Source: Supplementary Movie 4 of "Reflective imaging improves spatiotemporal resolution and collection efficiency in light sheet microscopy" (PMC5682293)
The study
The authors place live samples on mirrored coverslips in a two-objective light-sheet microscope (diSPIM, 0.8/0.8 NA), so that direct and reflected views are collected together, then fuse the views computationally by deconvolution. They test this on cultured cells and C. elegans embryos.

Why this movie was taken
It is a calcium-imaging test on a live, freely moving three-fold (late-stage) C. elegans embryo, strain AQ2953, expressing the calcium sensor GCaMP3 (brighter when calcium rises) from the myo-3 promoter, used here to follow muscle. No treatment is described. Unlike the companion Movie 3, the cameras used synchronized rolling-shutter slit detection. The greyscale panels are maximum intensity projections of the same deconvolved volumes, in the objective's coordinates: XY on the left, ZY on the right. One volume every 0.6 s, 600 volumes, about 6 min; clock in seconds. Scale bar 5 µm.

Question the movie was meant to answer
With slit detection on, what can be seen of muscle calcium signals in a moving embryo, where and when do they change, and how do the two viewing directions compare?

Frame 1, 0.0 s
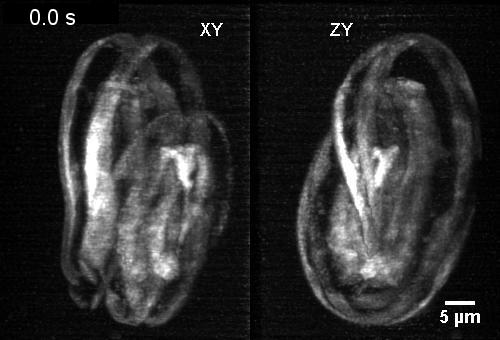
A three-fold *C. elegans* embryo has its worm-shaped body folded inside the eggshell, with body-wall muscle arranged in four strips running from head to tail. In these muscles, as other work shows, depolarisation opens voltage-gated calcium channels, stored calcium is released, and the rise drives myosin to shorten the cell. Alternating contraction of dorsal and ventral strips bends and rolls the embryo, and muscle tension also helps it elongate past two-fold. GCaMP3 under the myo-3 promoter reports calcium in these cells, though brightness also depends on sensor level. The movie asks where and when calcium changes while the muscles themselves keep moving.

At the start, muscle runs along several folded body segments, and the signal is already uneven. One long stretch of muscle is much brighter than its neighbours; it appears as a broad band in XY and probably as the narrow streak at the same height in ZY, as expected of a thin muscle sheet seen face-on and then edge-on. A compact, forked patch also glows at matching heights in both views, so it is probably one structure. These regions may hold high calcium, but strong expression could look the same. Only later changes can separate the two, and one frame cannot show contraction.

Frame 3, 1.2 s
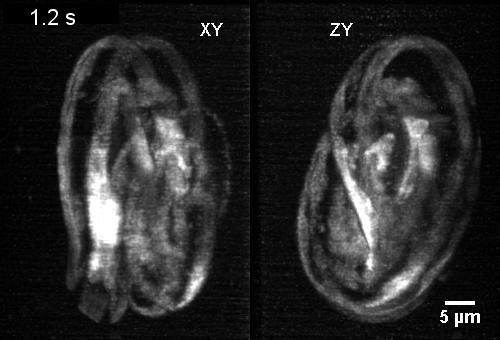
The embryo twitches: after a near-still first 0.6 s in which the brightest muscle dims slightly, its folded body shifts abruptly within the next 0.6 s, and the GCaMP3 pattern is rearranged with it. In the long muscle strip, signal drops in the upper part while a short block about 10 µm farther along becomes the brightest spot, also seen in the thin edge-on streak in ZY. Muscle on the outer bend near the lower pole, dim before, now glows in both views at matching height, and another patch appears deeper in ZY.

Sensor expression cannot rise this fast, so calcium probably rose in a few groups of muscle cells as they contracted, while others relaxed. However, the body also slid, which could carry already bright cells to new places, and shortening packs sensor more densely. The forked patch persists but is fainter, so its earlier brightness was probably not expression alone. The sampling is too coarse to show whether calcium rose before the movement.

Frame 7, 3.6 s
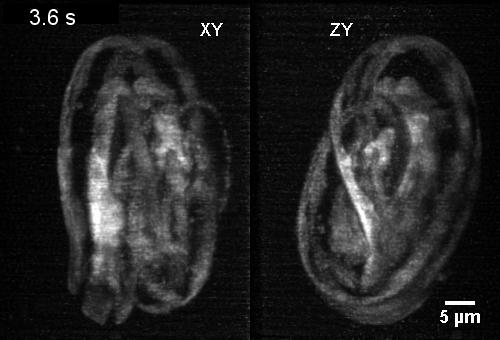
The muscles now recover unevenly from the twitch, losing calcium over about 2.4 s while the embryo nearly holds its pose. The patch on the outer bend near the lower pole loses almost half its signal in both views, whereas the bright block of the long strip dims by about a fifth, at much the same width and place. Because these cells barely move, sliding or denser packing cannot easily explain the losses. Muscle along the opposite outer edge of the embryo changes by only a few per cent, so uniform bleaching does not fit, and the patch gives the clearest evidence of falling calcium. The block is less certain, because the neighbouring outermost strip also dims by about a fifth: several segments may be relaxing together, or the brighter muscle may also be bleaching a little.

Calcium is probably being pumped back into the sarcoplasmic reticulum by SERCA and out across the membrane, though GCaMP3's slow calcium release stretches the visible decay. The block was saturated at first, so its true fall may be larger. Meanwhile the strip's upper part brightens slightly, perhaps as neighbouring cells become mildly active, although slow drift of the body could contribute.

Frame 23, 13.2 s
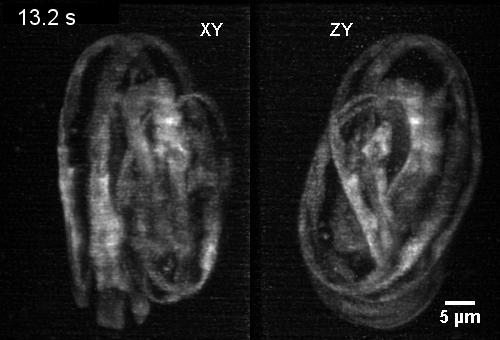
The muscles hand activity from one set of cells to another while the embryo creeps and rolls slowly inside its eggshell, without another abrupt twitch like the earlier one. The bright block of the long strip keeps losing calcium for several more seconds. Its sharp upper edge slides about 3–4 µm toward the lower pole, so the same cells are probably being carried along as the body shifts. That edge is probably a boundary between cells with different calcium, although overlapping folds could produce it too.

Muscle on the outer bend near the lower pole brightens by about 6.6 s, weakens, then brightens again, ending brightest at 13.2 s in both views. From about 11.4 s, the lower part of the outermost strip also brightens. Such opposite changes rule out bleaching as the main cause and suggest local calcium rises, perhaps driven by motor neurons or muscle-intrinsic activity. The forked region's upper part also brightens at matching heights, but rolling there makes calcium harder to separate from reorientation.

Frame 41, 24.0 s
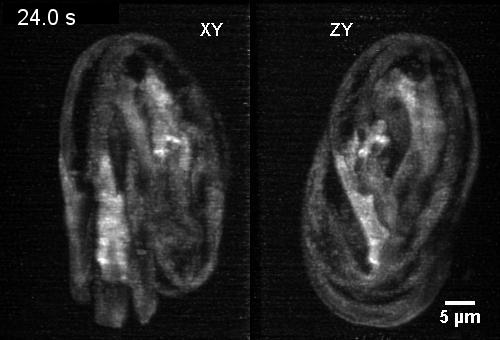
The embryo keeps sliding slowly inside the eggshell while calcium activity becomes more concentrated in a few muscles. The long strip's bright region travels about another 3 µm toward the lower pole, and its upper boundary now shows a tapered tip beside a notch. Body-wall muscle cells are known to be spindle-shaped and interlocking, so this favours a boundary between cells over overlapping folds. The strip's lower part brightens by about 18.6 s in both views, then stays bright with small dips and a slight gain at the end, probably renewed calcium entry or release, though sliding also carries bright cells there.

Muscle on the outer bend does the opposite overall. Its patch revives briefly near 18 s as it moves away from the lower pole, then fades to about half its starting brightness by 24.0 s, so relaxation probably accompanies the sliding, although rolling could contribute. The outermost strip also dims. Within about 4 s, a rounded body fold beside the forked region disappears from view, while a hook-shaped structure there sharpens and stays bright; reorientation may explain part of that gain. Movement and calcium are still too intertwined to show which leads.

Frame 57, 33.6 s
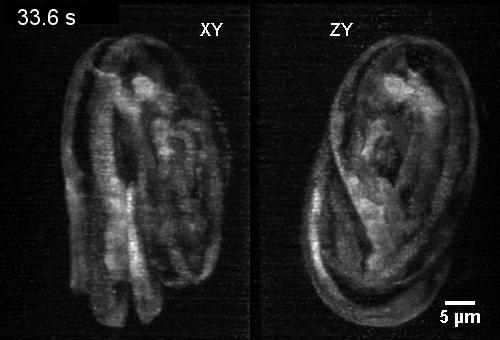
A new group of muscle cells switches on at the end of this interval. Between 31.8 and 33.6 s, a narrow strip on the body segment beside the long strip goes from dim to among the brightest muscle over about 15 µm. It shows at matching heights in both views, lying at the outer edge of that fold in ZY. The fold also shifts, so rolling may sharpen the strip, but such a gain in both views favours a real calcium rise, probably in one to a few neighbouring cells.

Before this, the long strip's bright cells gradually lose calcium while cells just above gain signal, so the boundary between them softens. Its streak also widens in ZY, suggesting that the segment is turning, which could account for part of the fading.

Boundaries in the long and outermost strips move roughly 2–4 µm toward the lower pole, while bright muscle across the upper bend retreats toward the upper pole. The body is therefore probably threading lengthwise around its bend. The hook stays in place but dims, mostly after 30.6 s, probably as its calcium falls.

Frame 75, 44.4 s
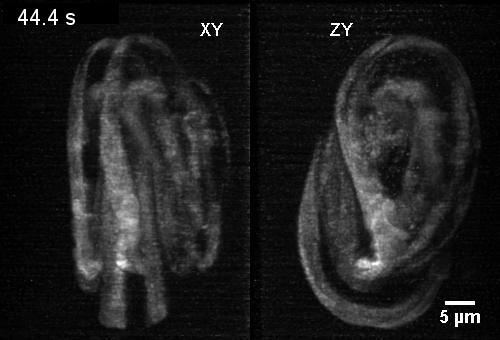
The newly active muscle group fires only briefly. Its narrow strip falls back to near its neighbours' level by 35.4 s in both views, halving in little over half a second, while that fold's lower end barely moves. At 42.0 s the same region flashes again, more weakly, in both views and dims within about a second. A repeat in the same place fits short calcium transients better than a chance roll, although a small turn of the strip could exaggerate each loss.

Between the flashes the embryo creeps quietly, and the hook and upper-bend muscle gradually dim, probably as their calcium falls. Boundaries in the long and outermost strips both slide about 3–4 µm toward the lower pole, supporting lengthwise threading of the body.

From about 39 s, muscle on the concave side of the lower bend brightens, reaching a compact peak at matching heights in both views at 44.4 s. Muscle shortening there would tighten the bend, so local contraction is plausible, though compression of the tissue would also concentrate sensor. The long strip's upper part brightens by 42.6 s, then narrows as the body shifts faster, probably by rolling.

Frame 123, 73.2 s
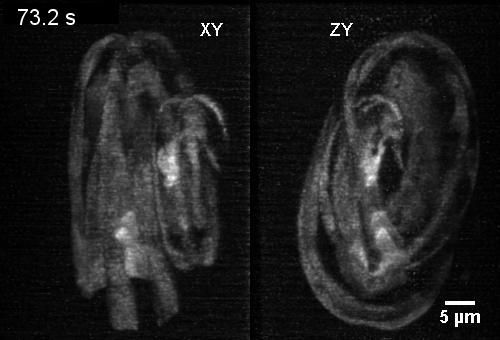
The embryo activates muscle broadly around the lower bend, then shifts activity to a separate body segment as its lengthwise slide nearly stops. From about 45 to 59 s the bend's base and the outermost strip's lower end are bright together. After the body slides about 4–5 µm in the first few seconds it almost halts. The long strip's upper part lights up at 49.2 s, fades by 54.0 s and lights again near 55 s, probably as brief calcium rises. The base and the outermost end then dim together between 58.8 and 60.0 s, so shared motor input is possible. A compact spot on the concave side, several µm above the earlier peak, fades more slowly, dims by 63.6 s and recovers by 68.4 s. The bend stays tight throughout, so passive compression explains these changes poorly; eggshell confinement may help hold the fold.

In the formerly forked region, a patch about 7 µm long begins to brighten at 63.6 s and is already intense by 66.0 s in both views, while its fold is nearly unchanged. A parallel strip beside it follows by 66.6 s. The fold reorganises visibly only from about 67 to 68 s, with sharper edges and a thin arc emerging at its upper end. Local calcium therefore rose about 3 s before the larger movement and may have driven it, though rolling may explain the arc and part of the later gain.

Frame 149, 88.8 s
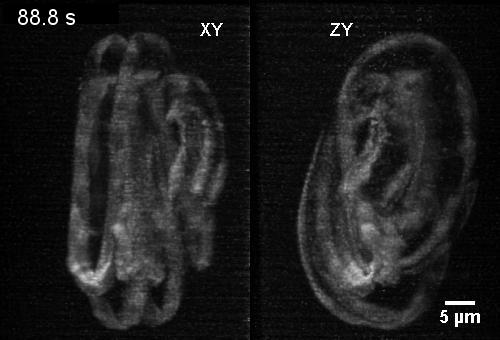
The embryo rolls and reverses its lengthwise slide while one muscle group relaxes and another becomes active. The patch in the formerly forked region dims by 75.6 s in both views, while its lower fold still holds its shape, so its calcium was probably falling before the larger turn.

By 78.6 s the body has rolled quickly. Dark lanes open between muscle strips in the outermost segment, probably non-muscle tissue between muscle quadrants turning into view, and the formerly forked fold straightens into parallel strips. That fold's upper end then curls back by 83.4 s, so this region keeps bending after the main roll. Around the roll, strip boundaries that had crept toward the lower pole turn and slide back toward the upper pole, about 2 µm by 88.8 s. Late-stage embryos are known to make prolonged bouts of directed motion forward and in reverse (PMC9448323), so this may be such a switch. The compact spot at the lower bend also dims, although the roll could contribute.

From 81.0 s the outermost segment's lower U-shaped turn stays nearly in place, yet its muscle brightens clearly by 86.4 s and peaks at 88.8 s, at matching heights in both views. A local calcium rise is therefore likely, perhaps holding or tightening the turn, though the U also sharpens, so some sensor crowding is possible.

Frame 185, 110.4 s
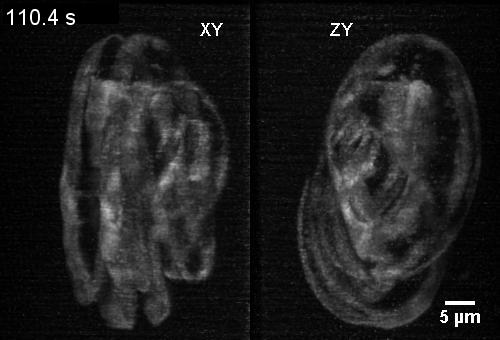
The muscles act together around the lower bend and then switch on a distant group, while the embryo slides steadily and reorganises more strongly near the end. The base of the U dims by about 93 s, then brightens again together with muscle at the adjacent segment's lower end, both peaking near 98–99 s. The U's arms stay bright to about 101 s, and all have largely faded by 106.8 s. Two rises in the same muscle favour repeated calcium release over a single slow signal.

Two strips flanking a dark lane form a matched pair, with bright, tapered cells at similar levels. Their tips slide roughly 4–8 µm toward the upper pole, continuing the reversed slide, and a thin bridge between them travels along. The U is therefore probably two muscle quadrants of one segment. The bridge may be muscle arms reaching a midline nerve cord, and shared motor input could explain the paired activity.

By 106.8 s, muscle near the upper bend brightens abruptly at matching heights in both views, probably a local calcium rise. By 110.4 s it has dimmed and spread while the outermost strip also fades, though rolling may contribute.

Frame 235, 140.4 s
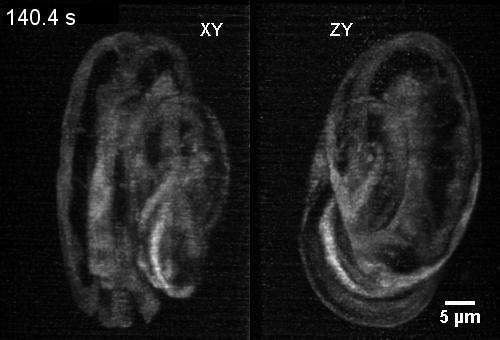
The embryo activates one side of its lower bend in two waves, longer than the earlier sub-second flashes, while its body keeps sliding toward the upper pole. Between 120.6 and 125.4 s the lower fold turns, and a curved muscle strip emerges at matching heights in both views, so rolling probably explains part of its first appearance. The strip then stays nearly in place, peaks near 129 s, dims by about 133 s, and brightens again through 140.4 s, when signal also extends around the bend in ZY. This rise and fall in place favours real calcium changes across several neighbouring muscle cells.

The strip appears to lie on the concave side, while muscle outside it stays dim. That fits the embryo activating one side while the opposite side relaxes, probably holding the bend, although the outer muscle could belong to another segment.

Meanwhile, muscle near the upper bend brightens by 120.6 s, then fades gradually, probably as calcium is cleared. Boundaries in the long strip travel about 7 µm toward the upper pole over the interval, so the directed slide continues through these changes. After 135.6 s, a dark lane widens beside the long strip, consistent with another small roll.

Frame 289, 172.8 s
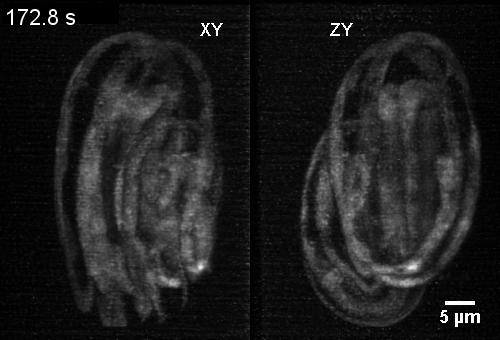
The calcium signal along the lower bend breaks down, and brief activity moves among nearby muscles as the embryo turns. At 145.8 s the curved strip is still bright, and a patch at the upper end of the inner fold brightens at matching heights in both views. Both have faded by 151.2 s, but the fold has also changed shape, so calcium clearance and reorientation probably both contribute. Between them, the outermost strip's lower end flashes: it doubles in brightness within 0.6 s at 146.4 s and is back to its former level by about 150 s, probably a short calcium transient.

Muscle at the extreme lower pole then lights up at 155.4–156.6 s and is dim again by 158.4 s while the outer bend stays nearly in place, favouring another short calcium rise. By 162.0 s, upper-bend muscle has reorganised into an oblique band and a blunt strip boundary in ZY has jumped several µm toward the upper pole, suggesting combined rolling and lengthwise sliding.

By 172.8 s two strips brighten together around the lower bend, their peaks matching in height across views. They are probably adjacent quadrants of one segment sharing motor input, although local crowding at the turn could add brightness.

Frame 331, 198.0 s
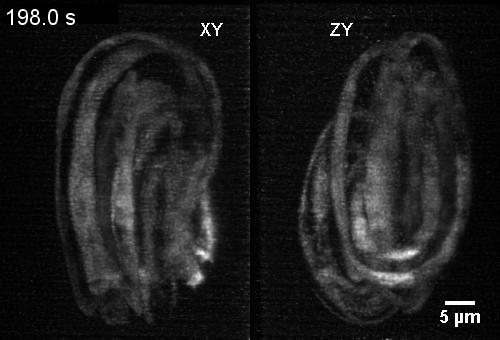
The lower-bend muscles relax and then fire again, now out of step. The two strips that were bright together lose calcium by 181.2 s. The outer one brightens by 189.6 s and partly fades by 193.8 s as the inner one rises, and both are bright at 198.0 s, with the peaks matched in height across views. Each rise begins while its strip keeps nearly the same shape, so local calcium entry or release explains it better than crowding at the turn. This weakens my suggestion that the pair simply shares motor input; the two strips can evidently be activated separately, or with a delay.

Another strip near the lower pole flashes twice, at 184.2 and 189.0 s, in both views. The first flash is nearly gone within 1.2 s, whereas the second lingers for about 3 s, so one muscle group can give calcium signals of different length. The strip inside the long strip also brightens from about 185.4 s, thin in XY and broad in ZY as a flat muscle sheet should look.

After 193.8 s the body reorganises faster. The kinked lower bend opens into a smooth U, and the long strip, which had been lengthening upward, now runs continuously around the upper bend. Rolling with lengthwise sliding is likely, and it may have exposed the new bright block beside the U.

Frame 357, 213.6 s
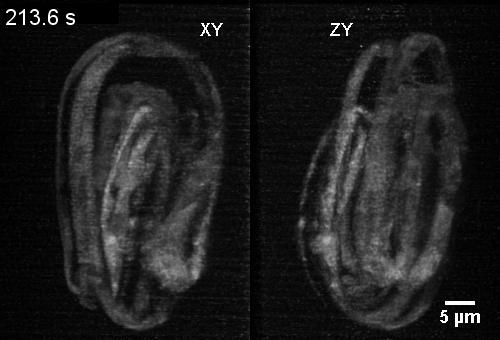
The lower-bend muscles partly relax as the embryo slides and turns, then activity moves to another segment. By 200.4 s the inner of the paired strips has lost most of its peak signal, but the outer one has lost only about a third and stays fairly bright past 202 s, so the two are again not cleared in step. As the fold turns, the thin U in ZY becomes a broader sheet, which spreads the remaining signal. The block beside the U is carried across the fold while dimming, supporting the idea that movement exposed it.

A blunt strip boundary on the far side of the U travels about 7–8 µm toward the lower pole, mostly before 205.8 s. This indicates lengthwise sliding that then slows.

Between 208.2 and 211.2 s, a tapered strip in the segment inside the long strip brightens at matching heights in both views, with little change in the fold, probably a local calcium rise. By 213.6 s it weakens as a neighbouring strip brightens along much of the segment. Activity may be passing between muscle quadrants, but dark lanes also open, so rolling probably sharpens the second strip.

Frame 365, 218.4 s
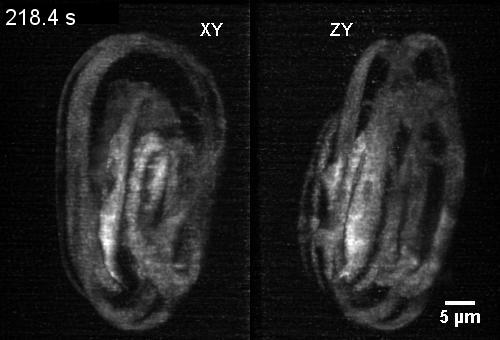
The embryo turns a folded segment and then strongly activates muscle along its edge. Between 214.2 and 215.4 s, the thin bright strip and its neighbour reorganise abruptly into a hairpin whose top lies about 4 µm closer to the lower pole. Both arms stay bright through 216.6 s. The strips may be quadrants that converge or overlap there, so this turn weakens my earlier idea of activity simply passing between them.

Between 216.6 and 217.8 s, a faint strip beside the hairpin lights up near its tapered lower end. By 218.4 s it is bright over about 8–10 µm, narrow in XY but a broad sheet in ZY at matching heights. Rolling opens a dark lane beside it and probably helps expose it, but a strong gain in both views favours calcium entry or release in one to a few cells. As this activation follows the abrupt turn, it cannot have caused it, though it may drive further bending. Meanwhile, muscle across the lower bend dims, probably relaxing as it reorients.

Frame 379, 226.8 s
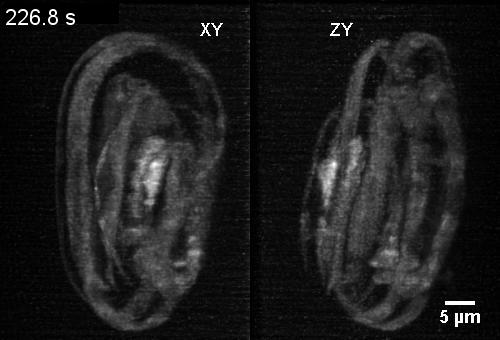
The newly lit strip relaxes almost at once, and activity then concentrates in one arm of the hairpin while the embryo stays fairly quiet. The strip loses most of its peak signal by 219.6 s in both views. In ZY its sheet remains about as broad and in the same place, so falling calcium is likelier than reorientation. No large bend follows, which weakens my suggestion that it would drive one, though a gap opens beside it by 222.6 s, consistent with a small roll.

One hairpin arm brightens into a wedge about 7 µm long by 222.6 s and stays bright through 226.8 s, at matching heights in both views. Its steady tapered shape suggests sustained calcium in one or a few spindle-shaped muscle cells. The adjacent arm's lower part fades after 223.8 s, so the two arms are at least partly independent.

Short crosswise patches also sharpen near the lower bend from 221.4 s, perhaps active cell ends or muscle buckled by the tight fold.

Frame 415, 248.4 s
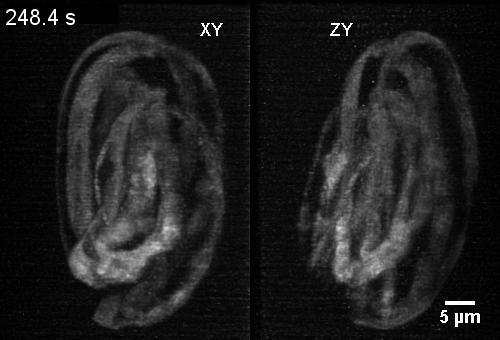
The embryo fires one muscle strip twice, reactivates the hairpin, and folds its lower bend sharply. The wedge loses calcium by 230.4 s and is near its neighbours' level by 234.0 s, when the tapered strip beside it lights up over roughly 20 µm at matching heights in both views. That strip largely fades by 236.4 s, then fires again, more strongly, from 238.8 to 240.6 s at similar shape and position. Each flash rises within about 1.2 s and halves in about 0.5–0.8 s, so short calcium transients across several neighbouring muscle cells are likely. Both hairpin arms brighten at 241.2 s, so they can act together as well as separately.

The lower bend begins squaring off as the second flash occurs, kinks by 244.8 s and ends about 7 µm from the lower pole, while a blunt-ended strip appears in the vacated space, probably through sliding and rolling. The tapered strip's transient could therefore have helped start the fold. Muscle in the bend itself stays dim until about 244.8 s, then brightens in both views, is strong by 246.6 s and peaks near 247.8 s. This later rise probably helps tighten or hold the fold rather than starting it, though crowding and overlap of the folded muscle add brightness.

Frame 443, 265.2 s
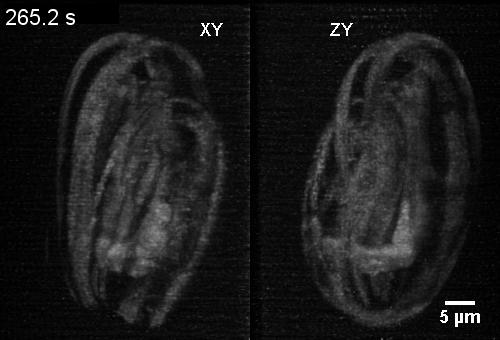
The lower-bend muscles relax unevenly after the sharp fold, and activity narrows to one arm of the bend. The separate patch above the bend loses most of its signal by 251.4 s in both views. By then the fold's outer corner has also pulled inward several µm and the long strip is visible almost to the lower pole, so sliding and rolling probably contribute to these early changes.

After 256.8 s the fold nearly holds its pose. Its base dims gradually and breaks into rounded lumps, while a wedge about 7–8 µm long up one arm does not simply linger: it brightens slightly again, peaking near 261 s in both views, before starting to fade. A modest renewed calcium rise in that arm is therefore likely while other cells clear theirs. The lumps may be shortened cells or muscle buckled by the tight bend.

The fold stays tight as the signal in its base falls. Weaker calcium, the still-active arm, residual tension or eggshell confinement may each help hold it, and the movie does not separate them. At the lower pole, the blunt-ended strip separates from its neighbour as a dark gap opens, consistent with slow rolling.

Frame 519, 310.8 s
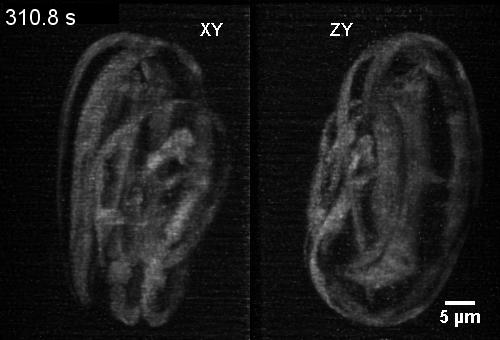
The embryo fires a brief burst in several separate muscles, turns one segment over, and then raises calcium in muscle nearer the middle of the body. Between 269.4 and 272.4 s, a strip on the outer segment and a tapered stretch beside the long strip's lower part flash together, at matching heights in both views, while the wedge brightens slightly. The flash begins before the outer segment visibly reorganises, so shared calcium activation may have helped start that turn. The wedge then dims by 273.0 s and is nearly lost by 280.2 s in both views, while the fold's base in ZY stays at about the same height, so calcium clearance is probable, though reorientation contributes. As the segment turns, an inverted-U strip comes into view; rolling probably exposes it.

One arm of that U is then bright over about 15 µm at 288.0 s, at matching heights in both views. Its signal later retreats to the upper 8–9 µm, perhaps as its lower cells relax or turn away. The opposite strip brightens from 295.8 s at nearly constant position and stays bright at 310.8 s, favouring a sustained local calcium rise.

A crosswise muscle patch bridges neighbouring strips, then largely breaks up, perhaps as a buckled fold straightens. Near the lower pole, the blunt ends become two rounded loops, consistent with slow continued sliding and rolling.

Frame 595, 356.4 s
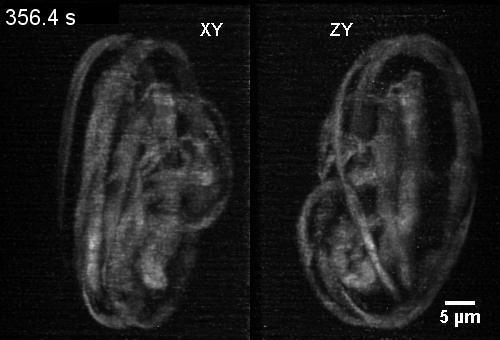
The embryo's muscles go through a quiet spell, then the lower bend fires before the body refolds. Both bright mid-body strips lose calcium by 325.8 s in both views while their folds still hold much the same shape, so clearance is likelier than rolling. A small upper-bend patch brightens at 318.6 s and fades by 325.8 s, probably a brief calcium rise.

From 334.2 s, a pair of muscle patches at the base of the lower bend brightens, peaks near 337.8 s and fades by about 343 s, at matching heights in both views. The fold changes little during the rise, so this is probably a several-second calcium rise shared by neighbouring strips.

By 341.4 s, an oblique strip in the inverted U brightens again as that segment begins to bulge outward. It forms a rounded loop by 348.6 s, so local contraction may contribute, but the order is unresolved.

The largest reorganisation comes after 348.6 s: the two loops near the lower pole give way to a smooth outer curve, probably through rolling and sliding. Between 355.8 and 356.4 s two neighbouring strips flash one after the other, ending with the long strip's lower part over about 7–9 µm at matching heights in both views; a blunt patch near the lower bend also glows. Turning may concentrate some signal, but a renewed calcium rise probably contributes. These returns show that the earlier dimming was not all bleaching.

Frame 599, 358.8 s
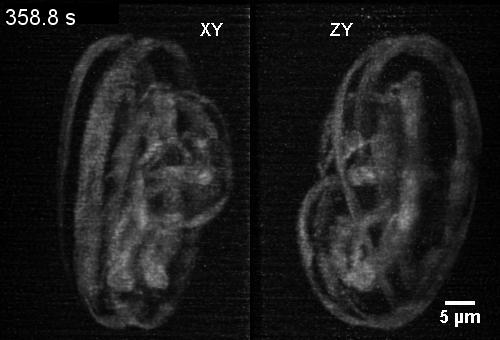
The embryo rolls again as the movie ends, and the long strip's glow proves short-lived. Its bright lower part weakens by 357.0 s and is back near its starting level by 358.2 s, halving about every 0.5 s, while the strip becomes a broad, even band in XY and stays thin in ZY. This pace matches the short transients seen in other strips, so falling calcium can account for the loss, though turning or unbunching of the muscle probably adds to it.

From 357.0 s, a tapered stretch of mid-body muscle brightens, with a patch at matching height in ZY. It stays bright through 358.2 s at nearly constant position, favouring a local calcium rise in one or a few cells, then softens slightly in XY.

After 357.6 s, the thin streak's lower part fades and breaks up in ZY. By 358.8 s a second blunt end stands beside the first near the lower bend, at similar brightness. These may be two quadrants of one segment, the second exposed mainly by rolling, though shared activation could contribute.

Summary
Body-wall muscle runs along the folded three-fold embryo in four strips. In these cells, as known from other work, calcium entry and release drive shortening, and pumps then clear the calcium. GCaMP3 reported activity in small muscle groups rather than the whole body, in two forms. Some strips flashed, rising within about 1.2 s and halving in about 0.5–0.8 s (33.6, 218.4, 234.0 and 239.4 s; separate strips flashed together near 270 s). Other groups stayed active for several seconds: the lower bend at 45–59 s, a curved strip there in two waves at 120–146 s, a hairpin arm at 222–228 s and a lower-bend pair at 334–343 s. The embryo twitched by 1.2 s, then slid lengthwise toward the lower pole until about 70–75 s, rolled, and slid back about 27 µm by 203 s. The lower bend folded sharply from about 239 s, glowed from about 245 s, and stayed tight as its base faded. Near the end the body refolded.

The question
Partly. Calcium-dependent changes are visible in individual strips and short, probably cell-sized, stretches of moving muscle. They are most convincing where muscle barely moved: the outer-bend patch at 1.2–3.6 s, the tapered strip at 234–236.4 s, mid-body strips at 318–326 s and the lower-bend pair at 334–343 s. Bright regions usually match in height across views. XY and ZY complement each other: a sheet that is broad in one is often thin in the other (0.0 s), and ZY adds depth, separating the wedge from nearby muscle at 226.8 s. Overall signal falls steeply in the first 10 s and then slowly, so some bleaching is likely. Rolling, crowding and projection overlap confound many other changes. Without a calcium-independent marker, cell tracking or a matched recording lacking slit detection, this movie cannot quantify calcium or show what slit detection gained.

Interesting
First, calcium may start some bends and reinforce others. Muscle in the formerly forked region brightened from 63.6 s and was intense by 66.0 s, before its fold reorganised at 67–68 s. The lower bend began folding during a flash in a neighbouring strip (238.8–240.6 s), but its own muscle glowed only from about 245 s. Confidence is low to moderate; faster imaging with a calcium-independent red muscle marker, tracked cell by cell, would test the order.

Second, activation can be shared or separate. Adjacent strips, probably quadrants of one segment, were active together at 172.8 s but staggered at 189–198 s, and one strip fired repeatedly without the hairpin beside it (234.0 s). Motor input may be separable, or excitability may differ. Confidence is moderate for the timing and low for the cause; imaging motor neurons with muscle would test it.

Third, the long slides and their reversal near 70–75 s resemble the directed forward and reverse bouts of late embryos, which need synaptic transmission (PMC9448323), rather than random twitching. Confidence is moderate for the reversal and low for the cause, because head and tail are not identified here; a head marker, and unc-13 mutants, would test it.

